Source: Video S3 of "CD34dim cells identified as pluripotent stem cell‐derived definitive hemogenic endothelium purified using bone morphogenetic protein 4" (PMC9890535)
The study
The authors differentiate human pluripotent stem cells (embryonic stem cell lines CHA52, H1 and H9) through mesoderm into hemogenic endothelium, the endothelium from which blood cells arise, using CHIR99021, BMP4 and blood cytokines. They sort CD34+ cells with magnetic beads on Day 5 and keep culturing them to see which cell types form.

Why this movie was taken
It follows cells of the megakaryocyte lineage in these cultures. It is a single-panel transmitted-light view with no fluorescent marker described, so colours do not report any molecule. Many rounded cells of different sizes are in view; no label shows which are of the megakaryocyte lineage. The cell line, culture day, frame interval, magnification and scale are not given for this movie, and no clock or scale bar is visible in the frames supplied. The logo at lower right is a video-converter watermark.

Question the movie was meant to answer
What do the cells in this culture look like, and how, if at all, do they change during the recording?

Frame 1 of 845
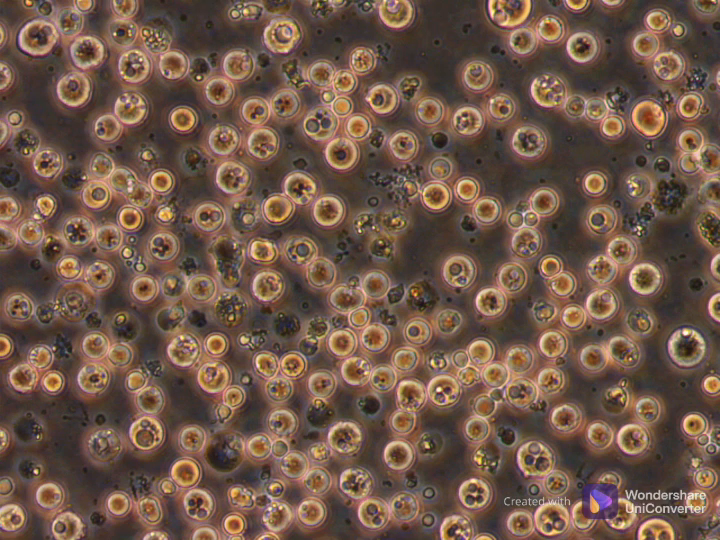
This culture holds blood cells descended from human pluripotent stem cells, which passed through mesoderm and then hemogenic endothelium, whose cells round up, lose their attachment and release blood progenitors. In the megakaryocyte branch, cells normally replicate DNA without dividing, become large and polyploid, build internal membrane, and finally push out long microtubule-driven proplatelets that break into platelets. The movie asks whether cells here show any such behaviour, or other change, while being watched.

At the start the population is crowded and very mixed. Nearly all cells are round and separate, with bright phase halos, as expected of loosely attached or floating blood cells rather than a spread endothelial sheet. Small, smooth, compact cells sit among larger ones, and many larger cells contain several clear-edged round vacuoles or dark granules. The vacuoles could reflect phagocytosis, membrane remodelling or culture stress, and a still frame cannot separate these. The largest cells are plausible megakaryocyte candidates, but size alone does not establish lineage or ploidy, and I see no clear proplatelet extensions. Dark, granular, collapsed bodies and scattered fragments between the cells suggest substantial cell death; some of the smallest particles could be platelet-like, but debris is at least as likely.

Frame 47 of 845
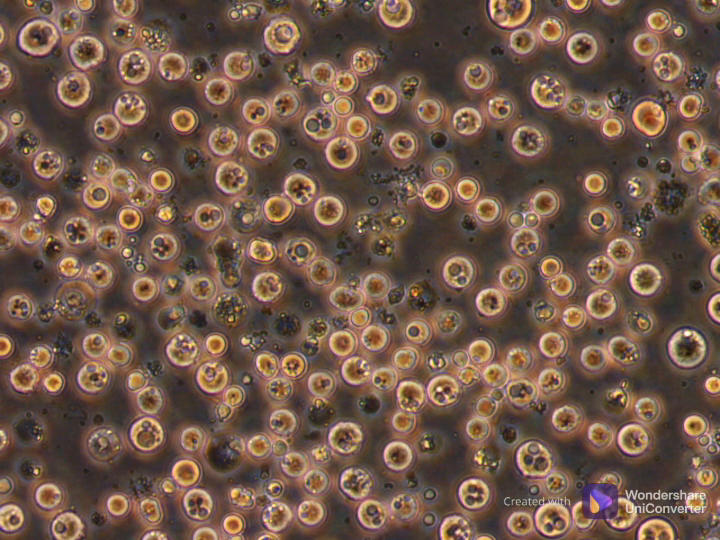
The cells hold their state over this interval: none divides, bursts, spreads or extends a proplatelet, and neighbours keep the same contacts. Both intact and collapsed cells stay in place, so the population has probably settled on the dish or is weakly adherent rather than drifting freely. Because the frame interval is unknown, this stillness does not show that the cells are inactive. Megakaryocyte enlargement and proplatelet growth generally take hours, so a short recording could easily miss them.

Inside several larger cells, the vacuoles and granules look sharper or differently arranged, but cell rims across the field sharpen at about the same time, so a focus shift explains most of this. Some organelle movement within the cytoplasm remains possible. The vacuoles persist in the same cells, suggesting stable compartments rather than brief surface folds, though their origin is still unresolved. The dead, granular bodies also persist, with no visible engulfment by neighbours.

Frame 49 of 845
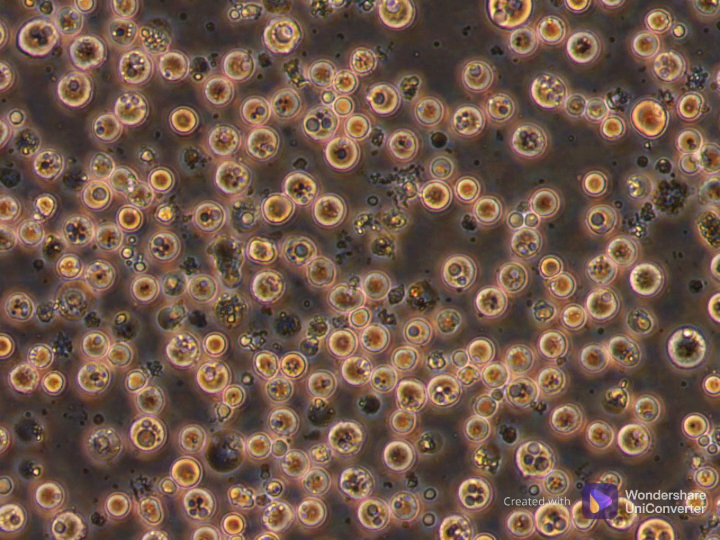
The culture shows no clear biological change over these two frames: the round cells keep their sizes, contacts and vacuoles, and none divides, bursts or extends a proplatelet. Rims and granules sharpen together across the field, so a focus change best explains the altered internal detail.

The sharper view does bring out one irregular, elongated, granular cell among the round ones. Its edge now looks lumpier, with a small bump on one side, but the whole field refocused at the same moment, so I would not call this blebbing or migration. It could be a dying cell, a clump of remnants, or an adherent macrophage-like cell. It is too short and thick to read as a proplatelet. Nearby, several pale, granular cells lack the bright halo of their neighbours. Their cytoplasm has probably thinned or leaked out through damaged membranes, placing them between the intact cells and the collapsed debris.

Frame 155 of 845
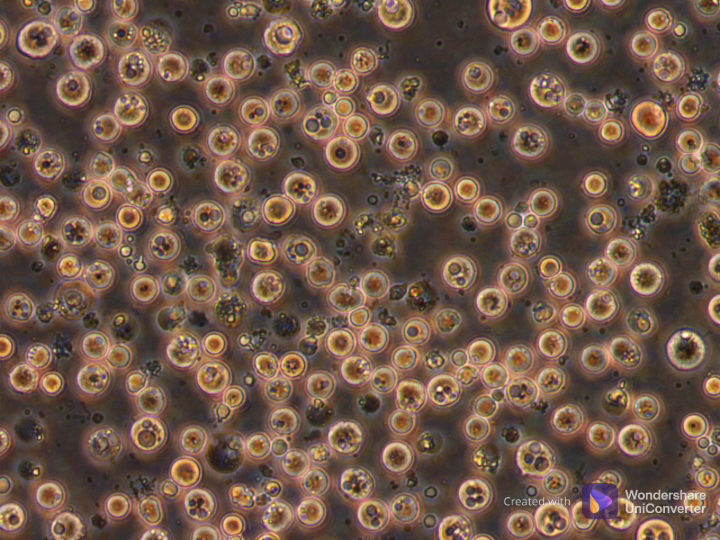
The cells remain essentially static over this longer interval, with focus steady. The vacuolated cells keep their size, outline and compartments, and none divides, ruptures or extends a proplatelet. The large cell with a bright bead at its rim shows this well: the bead neither grows nor detaches, so it looks like a stable inclusion or surface bleb rather than the start of a protrusion.

The liveliest motion is outside the intact cells. Strings of small dark granules, attached to a small pale body that lies against a dense round cell, bend and rearrange over and over, while compact collapsed bodies keep their pattern. The strings are probably remnants of a broken cell, held at one end and shaken by thermal motion or weak flow. A beaded proplatelet is less likely, since I see no smooth shaft and no steady lengthening, but nothing here identifies them. Intact cells shift only slightly, without spreading or changing shape, which suggests that they rest on the dish rather than crawl.

The pale cells without halos and the dark granular remnants also persist, so I see no cell completing death or being cleared here.

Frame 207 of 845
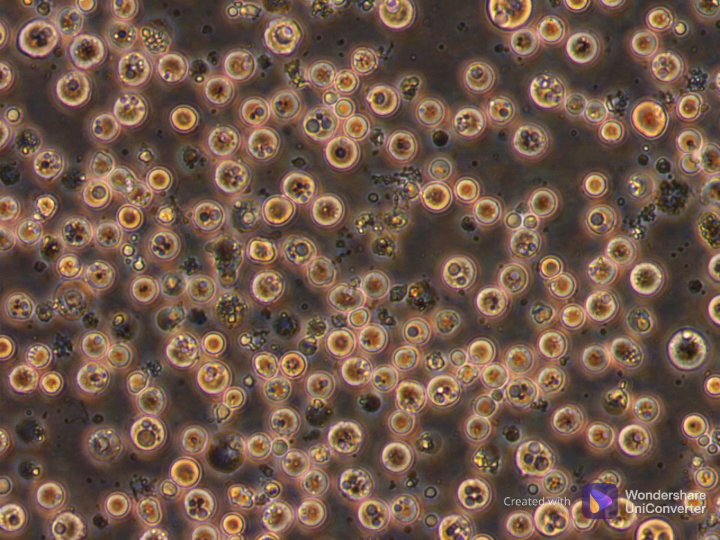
The culture again holds steady: no cell divides, bursts, enlarges or extends a proplatelet, and the collapsed bodies are neither cleared nor visibly joined by new ones. A few round cells shift very slightly against their neighbours, which fits the passive jostling of loosely resting cells already described.

One large cell shows how stable the internal compartments are. It keeps a single big, round, sharply bounded body, with several smaller vacuoles crowded along one side, and none of these fuse, empty or move to the surface. The big body could be a large vacuole, an engulfed cell or remnant, or less likely a nucleus; phase contrast alone cannot decide. An unchanging arrangement argues against rapid vacuole fusion or discharge during this stretch, but says little about slower digestion or membrane remodelling. Nothing here identifies this cell as a megakaryocyte.

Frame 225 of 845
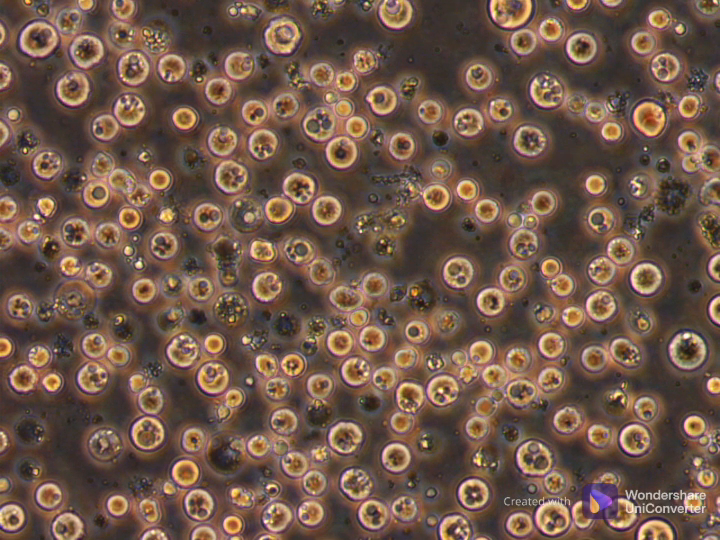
The culture stays biologically quiet: no cell divides, ruptures, enlarges or extends a proplatelet, and neighbours keep their positions and contacts. Rims and contents change together across the field just after the start, go on changing slowly, and begin to turn back at the end. This fits an excursion of the focal plane rather than a coordinated cell response.

The excursion shows how much apparent internal structure depends on depth. Most vacuoles gain contrast, while a large cell that seemed to hold one crisp dark centre now shows a blurrier one. Outlines keep their places, so I would not read this as vacuole fusion, emptying or digestion.

One pale cell near the centre-left of the group shows a wide, faint outline around a brighter round body. Faint traces of the same edge were already there before the refocus, at a similar distance from the cell's centre, so the cell did not swell here. It is probably a large cell that has lost dense cytoplasm but keeps a nucleus or vacuole, which modestly supports the earlier reading of halo-less cells as dying.

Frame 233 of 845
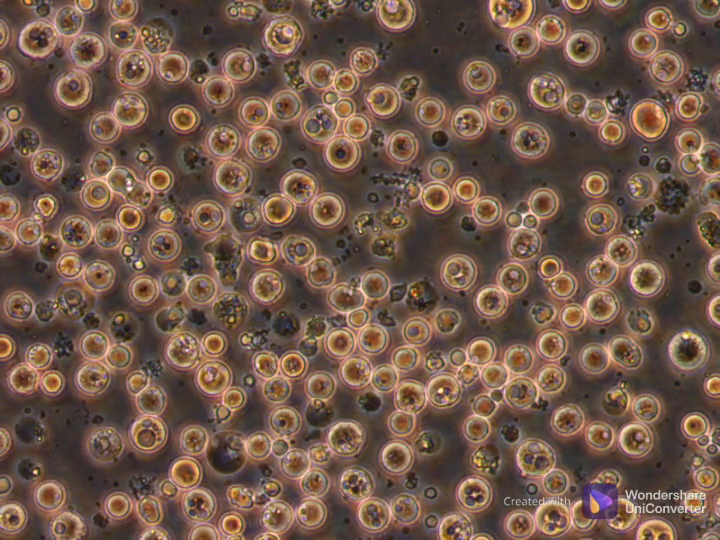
The cells themselves do not visibly change: none divides, bursts, enlarges or extends a proplatelet, and neighbours keep their places. Rims, vacuoles and debris change together across the field, so this is another change of focal plane, probably toward the dish, since many small remnants between the cells become crisp.

The large cell with one big round body and a cap of smaller vacuoles again shows that arrangement clearly, supporting stable compartments rather than emptying or fusion. The elongated granular cell now shows an irregular margin with short side projections and comes into focus along with the debris. It may therefore be flattened on the dish, which slightly favours an adherent, macrophage-like cell, though a dying cell or clump of remnants remains possible.

The pale cell with the wide outline keeps that outline in this plane, with a somewhat firmer edge and no clear change in width. The outline is therefore probably the cell's real boundary rather than a defocus ring, and the cell is neither swelling nor collapsing. Its low contrast and granularity still fit a damaged cell.

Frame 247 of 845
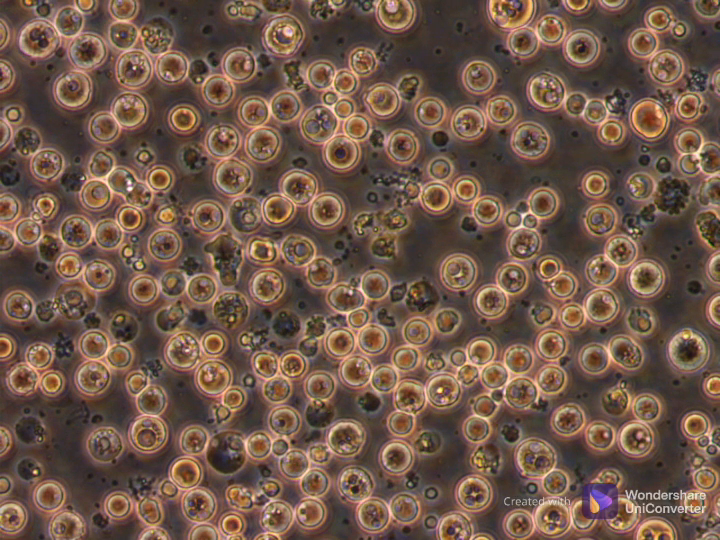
The culture shows no visible biological change here: no cell divides, bursts, enlarges or extends a proplatelet, and intact cells, pale cells and collapsed remnants keep their places and contacts. Vacuoles and granules change slightly in contrast in many unconnected cells at once while cell outlines hold, so a small focus shift explains this better than secretion, fusion or digestion.

The elongated granular cell keeps its blunt side projection and tapered body as focus changes. Its irregular form is therefore probably real, but the projection neither lengthens nor retracts, so there is no sign of crawling or of reaching for nearby debris. A resting macrophage-like cell, a dying cell or a clump of remnants all still fit. The edge of the wide pale cell becomes more distinct without becoming wider. Focus therefore governs how clearly its boundary shows but not where it lies, which fits a large, low-density cell of constant size.

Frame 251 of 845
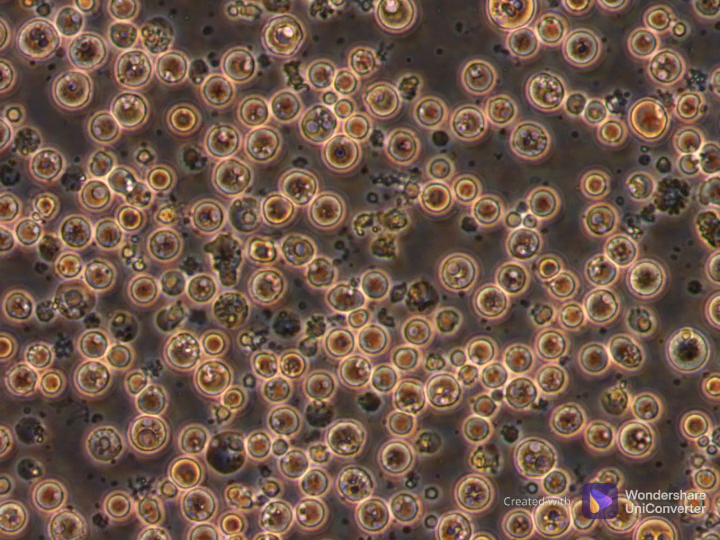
The culture still shows no biological change: no cell divides, bursts, enlarges or extends a proplatelet, and intact cells, pale cells and dead remnants keep their places and contacts. Dark contours sharpen around many separate cells together while their diameters hold, so a small focus shift explains the new detail better than a shared surface response.

In this plane, the elongated granular cell has a more scalloped margin, and a few large vacuolated cells have slightly uneven rims. These could be small membrane folds or vacuoles pressing against the surface, but they appear with the refocus, so they are not evidence of new blebbing or early proplatelet formation. The elongated cell's side projection stays the same length, and the cell with one big round body keeps its cap of smaller vacuoles. Both fit lasting structures seen at different depths, and neither settles which cells are megakaryocytes.

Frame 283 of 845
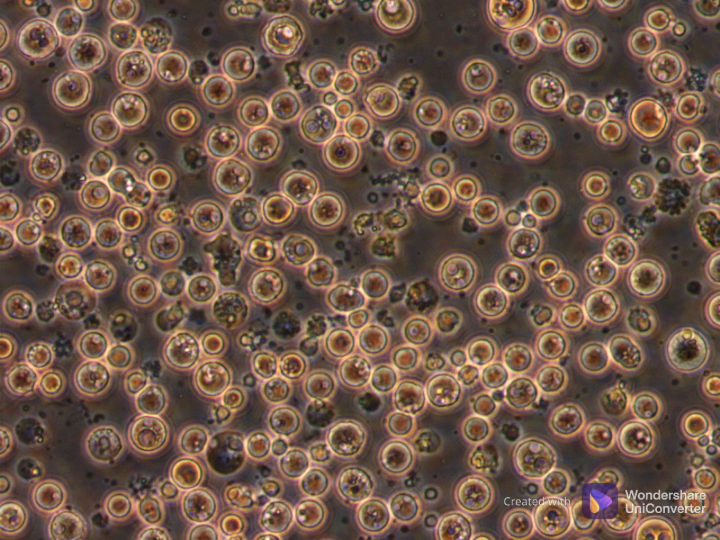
The culture shows no visible biological change over this interval: no cell divides, bursts, enlarges or extends a proplatelet, and no dead remnant is engulfed. Focus is steadier than before, so this stillness is better evidence of stable cell shape than the earlier stretches, although the unknown frame interval still leaves slow megakaryocyte maturation untested.

Cells touching one another keep the same partners. Where two very small round bodies sit wedged between larger cells, they neither merge with them nor separate. They could be small cells, fragments or shed blebs, and lasting contact alone does not show adhesion, budding or phagocytosis. A nearby large cell keeps its cluster of round inclusions, with only slight contrast flicker and no clear fusion or discharge. The uneven rims noted earlier have not grown into blebs or protrusions, which further weakens any reading of them as early proplatelet formation.

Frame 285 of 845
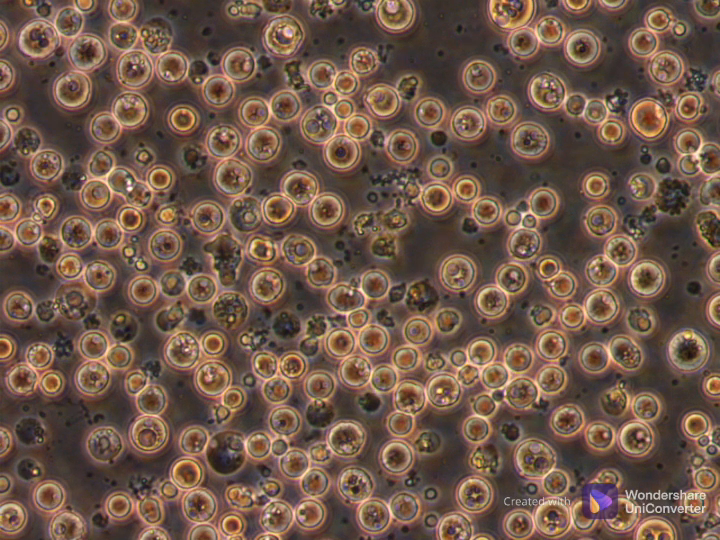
The culture does not visibly change over these two frames: no cell divides, bursts, enlarges or extends a proplatelet, and the two small bodies wedged between larger cells keep their contacts. Granules and vacuoles shift slightly in contrast in many separate cells at once while their outlines hold, so a small focus change explains this better than organelle traffic.

The large, dark, raspberry-like body keeps its knobbly margin and sheds no new pieces. Its clustered lobes fit a cell that had already blebbed and condensed, probably by apoptosis, though an aggregate of debris is possible. The intact vacuolated cell beside it makes no move to engulf it. The large cell with the rim bead also keeps its bead and dark granular centre, so neither budding nor granule release is seen there.

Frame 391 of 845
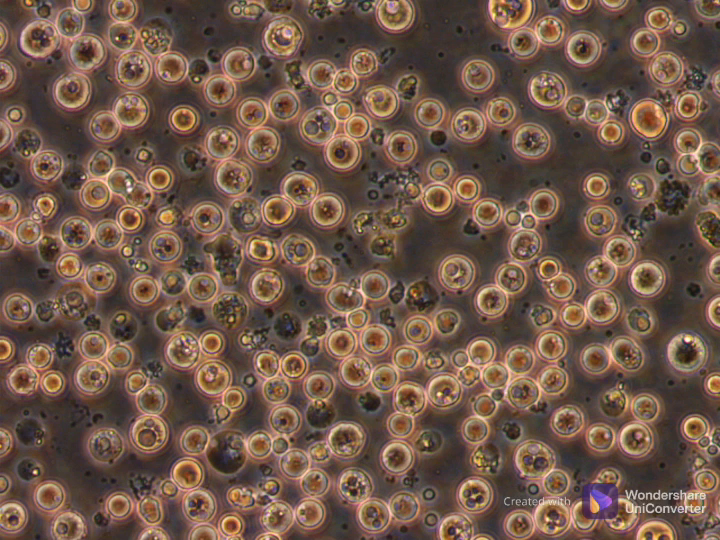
The culture remains biologically static through this longer stretch: no cell divides, ruptures, enlarges or extends a proplatelet, and no remnant is taken up by a neighbour. Cells shift by only a small fraction of their diameter and keep the same contacts. One large vacuolated cell does turn slightly: its bright inclusion and smaller bodies swing round together by roughly 20 degrees while its outline holds. Passive rolling of a round, loosely resting cell explains this better than transport of single organelles, though a turn of the contents alone would look similar.

The large cell with the rim bead keeps its diameter and dark granular centre. Its bead becomes brighter and more compact at the same edge as the focal plane shifts slightly early on, and the cell's outer contour can be traced outside it at the start. It is therefore more likely an inclusion just inside the membrane than a bleb, and there is no sign of secretion or budding. A pale granular cell nearby carries a short, narrow tip with a small particle at its end. The tip neither lengthens nor pinches off, so it is probably a membrane remnant or attached debris; a proplatelet would be expected to elongate, though perhaps too slowly to register here.

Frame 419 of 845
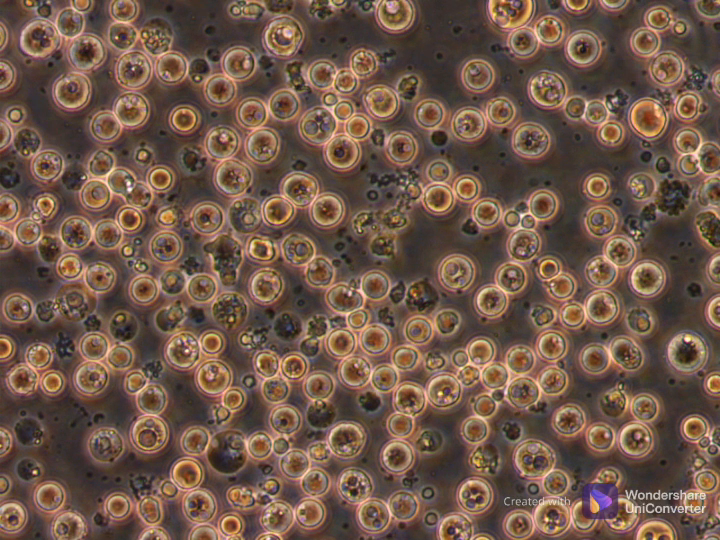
The culture again shows no biological change: no cell divides, ruptures, enlarges or extends a proplatelet, and intact cells, pale cells and dead remnants keep their contacts. In the large cell with the rim bead, the bead keeps nearly the same brightness and the same place at the edge, which supports the earlier reading of a lasting inclusion. The bright granules where two pale cells touch also persist without visibly passing from one cell to the other.

The small, smooth, strongly refractile cells keep their even interiors and gain no vacuoles, while their vacuolated neighbours lose none. The two appearances therefore do not interconvert over this stretch. The compact cells could be less mature progenitors or cells shrunken and condensed early in death; their brightness reflects dense contents but cannot tell these apart. The elongated granular cell holds its shape beside an angular bright body without engulfing it, so its macrophage-like identity remains unsupported by behaviour.

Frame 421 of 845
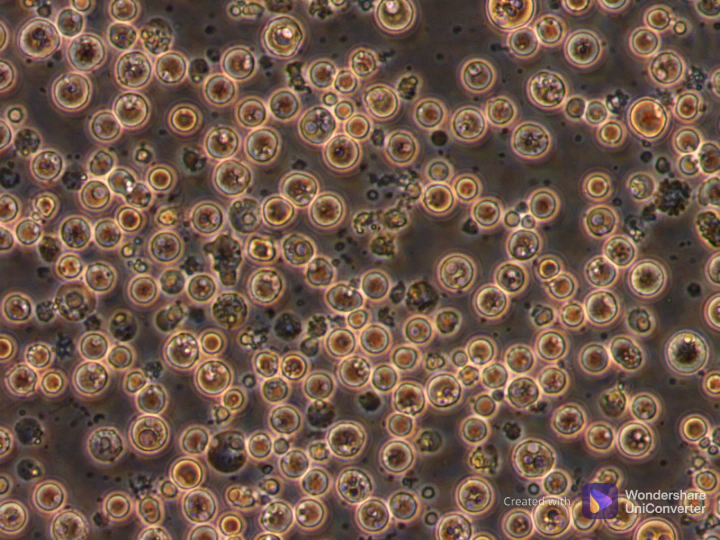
The culture shows no lasting biological change over these two frames: no cell divides, ruptures, enlarges or extends a proplatelet, and the elongated granular cell keeps its outline and side projection.

Inside several intact cells, including one just beside the elongated cell, the granules and small vacuoles look different from one frame to the next while the cell outlines hold. The collapsed granular bodies change just as much, and rims sharpen across the whole field in the same step, so a change of focal plane explains the difference. The smooth compact cells change least, as expected if there is little inside them to pass in and out of focus. Nothing here shows particles moving within the cytoplasm, directed transport, granule release or megakaryocyte maturation.

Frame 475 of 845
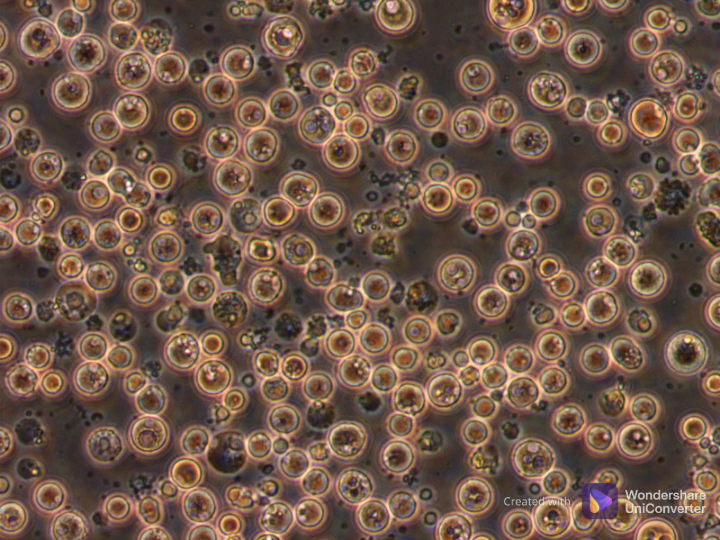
The culture stays in the same state: no cell divides, ruptures, enlarges or extends a proplatelet, and the dead remnants are neither cleared nor joined by new ones. The two small bodies wedged between larger cells keep their contacts, and the raspberry-like body keeps its lobes, as expected if its blebbing finished before filming.

Focus is steady through this stretch, and the heavily vacuolated cells mostly keep the arrangement of their inclusions, with only slight shifts and no net drift toward the rim or centre. Interiors of collapsed bodies change about as little, so this interval gives no clear sign of livelier motion in the vacuolated cells, and none of transport or discharge. A large, strongly refractile cell nearby keeps its even, dense interior and the pale, notch-like region against its margin. The notch neither deepens nor pinches the cell, so it is probably a peripheral vacuole or inclusion rather than a cleavage furrow. The cell's size and density alone do not make it a megakaryocyte.

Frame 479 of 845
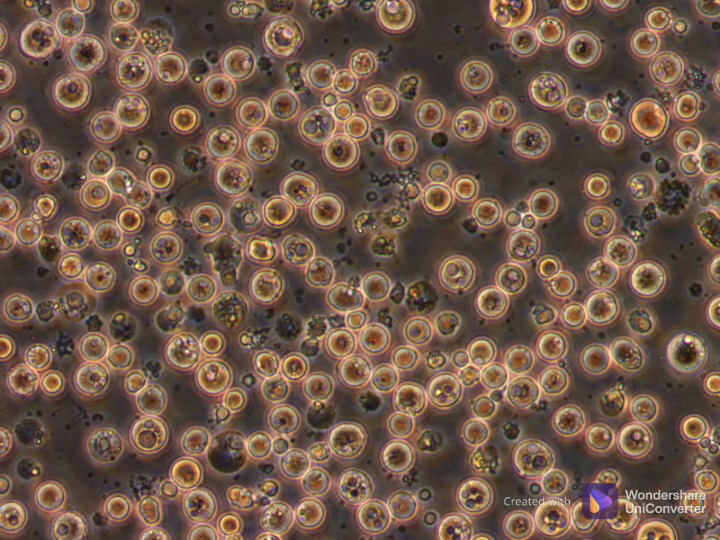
The culture shows no biological change over this short interval: no cell divides, ruptures, enlarges or extends a proplatelet, and contacts hold. Rims and debris change together, so the focal plane moved again, bringing different depths of the round cells into view. Several vacuolated cells, including the one just beside the elongated granular cell, now show distinct dark round inclusions where their contents looked paler or more mixed. Their outlines hold, so this is better explained by optical sectioning than by new vacuoles or granule formation.

The collapsed bodies change as much as the vacuolated cells, while the smooth compact cells change less. What matters is therefore probably how much internal structure a body holds, rather than whether the cell is alive or its contents are fluid. The inclusions evidently differ in refractive index from the surrounding cytoplasm, but whether they are watery vacuoles, lipid droplets or engulfed material remains open.

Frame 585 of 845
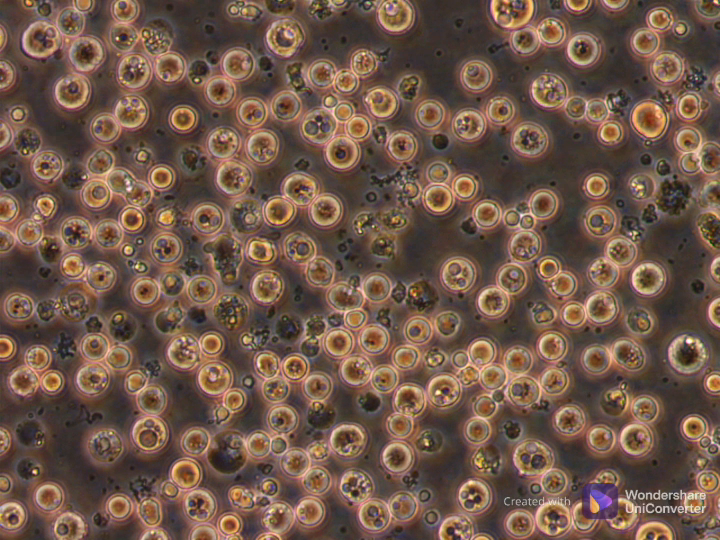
The culture remains static at the level of whole cells: none divides, ruptures, enlarges or extends a proplatelet, and contacts hold apart from slight jostling.

Inside the vacuolated cells, the dark round bodies sharpen and soften again about midway, and rims and halos across the field do the same, so an excursion of the focal plane accounts for most of this change. On either side of the excursion the cell beside the elongated granular cell keeps the same large vacuoles in the same order, and its smaller bodies shift only slightly. Other vacuolated cells behave the same way. Their contents change a little more than those of compact collapsed bodies and smooth cells, which leaves room for slow wandering of inclusions or slight turning of the cell.

There is no fusion, discharge or movement toward the rim. The most mobile material is still the strings of granules outside the cells, which keep flexing. None of this says anything specific about the megakaryocyte lineage.

